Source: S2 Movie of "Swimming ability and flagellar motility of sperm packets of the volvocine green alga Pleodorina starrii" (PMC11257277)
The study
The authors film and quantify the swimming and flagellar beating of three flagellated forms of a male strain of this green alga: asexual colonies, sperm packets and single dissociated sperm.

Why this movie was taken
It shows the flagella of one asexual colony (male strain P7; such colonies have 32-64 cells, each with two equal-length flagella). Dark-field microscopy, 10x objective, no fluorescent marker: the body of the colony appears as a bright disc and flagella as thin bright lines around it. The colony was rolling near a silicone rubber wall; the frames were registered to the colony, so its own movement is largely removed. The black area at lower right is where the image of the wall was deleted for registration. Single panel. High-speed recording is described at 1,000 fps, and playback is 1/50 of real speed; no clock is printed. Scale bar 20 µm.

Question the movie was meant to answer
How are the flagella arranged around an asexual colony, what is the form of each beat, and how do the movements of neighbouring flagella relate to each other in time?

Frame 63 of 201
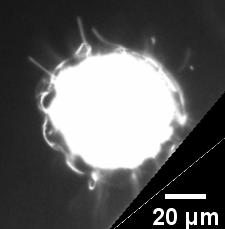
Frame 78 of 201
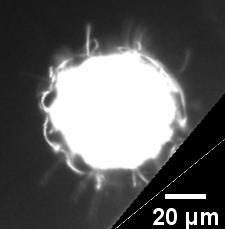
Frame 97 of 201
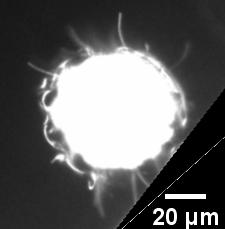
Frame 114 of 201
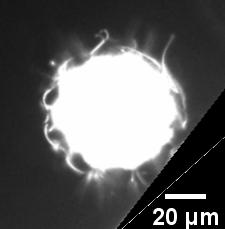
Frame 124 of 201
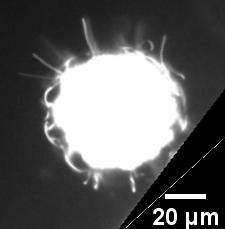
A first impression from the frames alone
One flagellum seems to pause extended, then make one slow stroke, while neighbours beat through more than a full cycle. Seen: a faint, curved, extended flagellum keeps almost the same position and tilt in nearly every sampled frame from about 52 to 98. Over that span the upper pair and the middle flagellum complete about one to one and a half beats. By frames 103-109 a flagellum beside that place is sharp, and it sweeps slowly through upright by about 121-126 and leans by 132. A stroke at the same shoulder in frames 1-29 also looks slow. Known: colonial volvocine flagella can slow or stop transiently, for example in light responses of Volvox. Inferred: this flagellum rests at the start of its power stroke instead of cycling continuously, perhaps because of the imaging light, the nearby wall or its anterior position. The notes call it slow but do not report the pause. The faint and the sharp flagellum may not be the same one, and the signal is weak.

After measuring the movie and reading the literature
One colony flagellum holds still while neighbours beat
In one filmed Pleodorina colony, a single flagellum uncurled, held itself out almost motionless for about 35 thousandths of a second while nearby flagella kept beating, and then made one slow stroke; why it did so was not tested.

Flagella of colonial green algae usually beat continuously, in waves that sweep from the front of the colony to the back. The first reader suspected that one flagellum on the upper-right flank stopped while its neighbours kept going. Every-frame tracking supports this, for one event in one colony.

What would establish a cause (changing the light, moving away from the wall, marking the poles, filming more colonies) cannot be done with this material, so the cause stays untested.

A faint, defocused flagellum appears as a loop, opens in frames ~32-50 and is extended by ~52. It keeps one curved shape to ~90. Over frames 66-90 its line stays within ~1.3 px (~0.6 µm) at three heights, with constant width. The tracker gives 0.01 px/frame for the hold, 0.71 for the following stroke and 1.6-2.0 for neighbours. An automatic search found one hold over 20 frames among 33 tracks at R=84 (36 frames), and the same one among 45 and 33 tracks at two other radii (31, 35 frames); six other strokes began during it. Against a clean distinction, near-holds of 15-19 frames occur elsewhere, and here the tip creeps outward and leans from ~88-92.

From ~95 the line swings over, finishing by ~132-137. In frames 94-110 there is a single ridge at each radius from 78 to 94 px, and the search links hold and stroke as one track. One flagellum is likelier, but contrast dips at 100-106 and the root is hidden, so a hand-over to a second flagellum is not excluded.

At the stated 1,000 fps the dwell is ~31-36 ms within 3 px, about one neighbour beat (31-36 frames on the left, 44-48 at the top).

Explanation is inference. Strokes run away from this flank, suggesting the colony front; flagellar filming used unfiltered mercury light. In Volvox, front cells respond most to light, and front flow was reported to stop on illumination; Gonium flagella slow when lit; V. carteri shows a frequency bias and phase slips. But a 49-frame beat and a 19-frame near-hold on the lower-left flank argue against a purely front effect. Plain beat irregularity is nearly as likely.

The text read does not mention the pause. Fig 4B shows the slow stroke entering at its right edge, and its sampling line ends just short of the hold. Supplementary Figs S1-S2 could not be opened. No other movie shows an asexual colony. This is a single real event, and a new instance of known slowing and irregularity.

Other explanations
1) Two flagella, a still one then another making the stroke: for, sharper base appears a few px away, contrast dips at 100-106; against, one ridge per radius and one linked track. ~20%. The dwell would stand, the slow stroke would not be its own.
2) Beating along the optical axis, still only in projection: for, defocused; against, constant width, curvature and place, no curl seen. ~8%.
3) Debris, static edge or registration artefact: against, it uncurls and strokes; six other strokes proceed in the same registered frames. ~2%.
4) As cause, wall or sticking tip: for, wall on this side; against, no contact seen; distance to the deleted wall unknown. ~15%.
5) As cause, ordinary beat irregularity or a phase slip with no light or pole effect: for, shorter near-holds of 15-19 frames elsewhere; against, none approaches 31-36 frames. ~35%.

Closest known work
Nearest: PMC2920248 (opened, passages), Volvox rousseletii: light changes beating most at the anterior; it cites V. carteri and V. aureus front flow stopping on illumination, without direct flagellar imaging. Same: slowing or stopping in front cells. Left as new: a directly imaged dwell of one flagellum, at one beat phase, in Pleodorina; a light link is not shown here.
PMC4528573 (opened, passages), V. carteri: symplectic waves, beat-frequency bias along the axis, phase defects where posterior flagella slip ahead. Differs: inferred from flow, no dwell.
PMC7616084 (opened, passages), Gonium: individual flagella slow on light step-up, with variability among flagella. Differs: controlled light, frequency only.
PMC7616081 (abstract opening in search only), Chlamydomonas: fluctuating interbeat intervals, waveform noise peaking between power and recovery strokes. Differs: unicell.
No single-flagellum dwell in Pleodorina found in 7 searches of titles and abstracts.

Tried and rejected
Slow strokes at frames 1-28 and 97-137 as successive beats of one flagellum (cycle ~110 frames): plausible, but other flagella stroke and curl at the same shoulder (frames 34-52; tips at 18, 58, 128), so not claimed.
A beat-skip in the neighbouring curling flagellum (intervals 40, 70, ~40): identity uncertain.
The 163-193 line as a second pause: prominence mostly 3-9 grey levels, drifts, fades, not found by the automatic search.
A clean front-to-back beat-rate gradient: windows hold several flagella, 60-80 deg is mixed and the lower-left flank is also slow, so not claimed.
R=74 tracking failed from body glare.

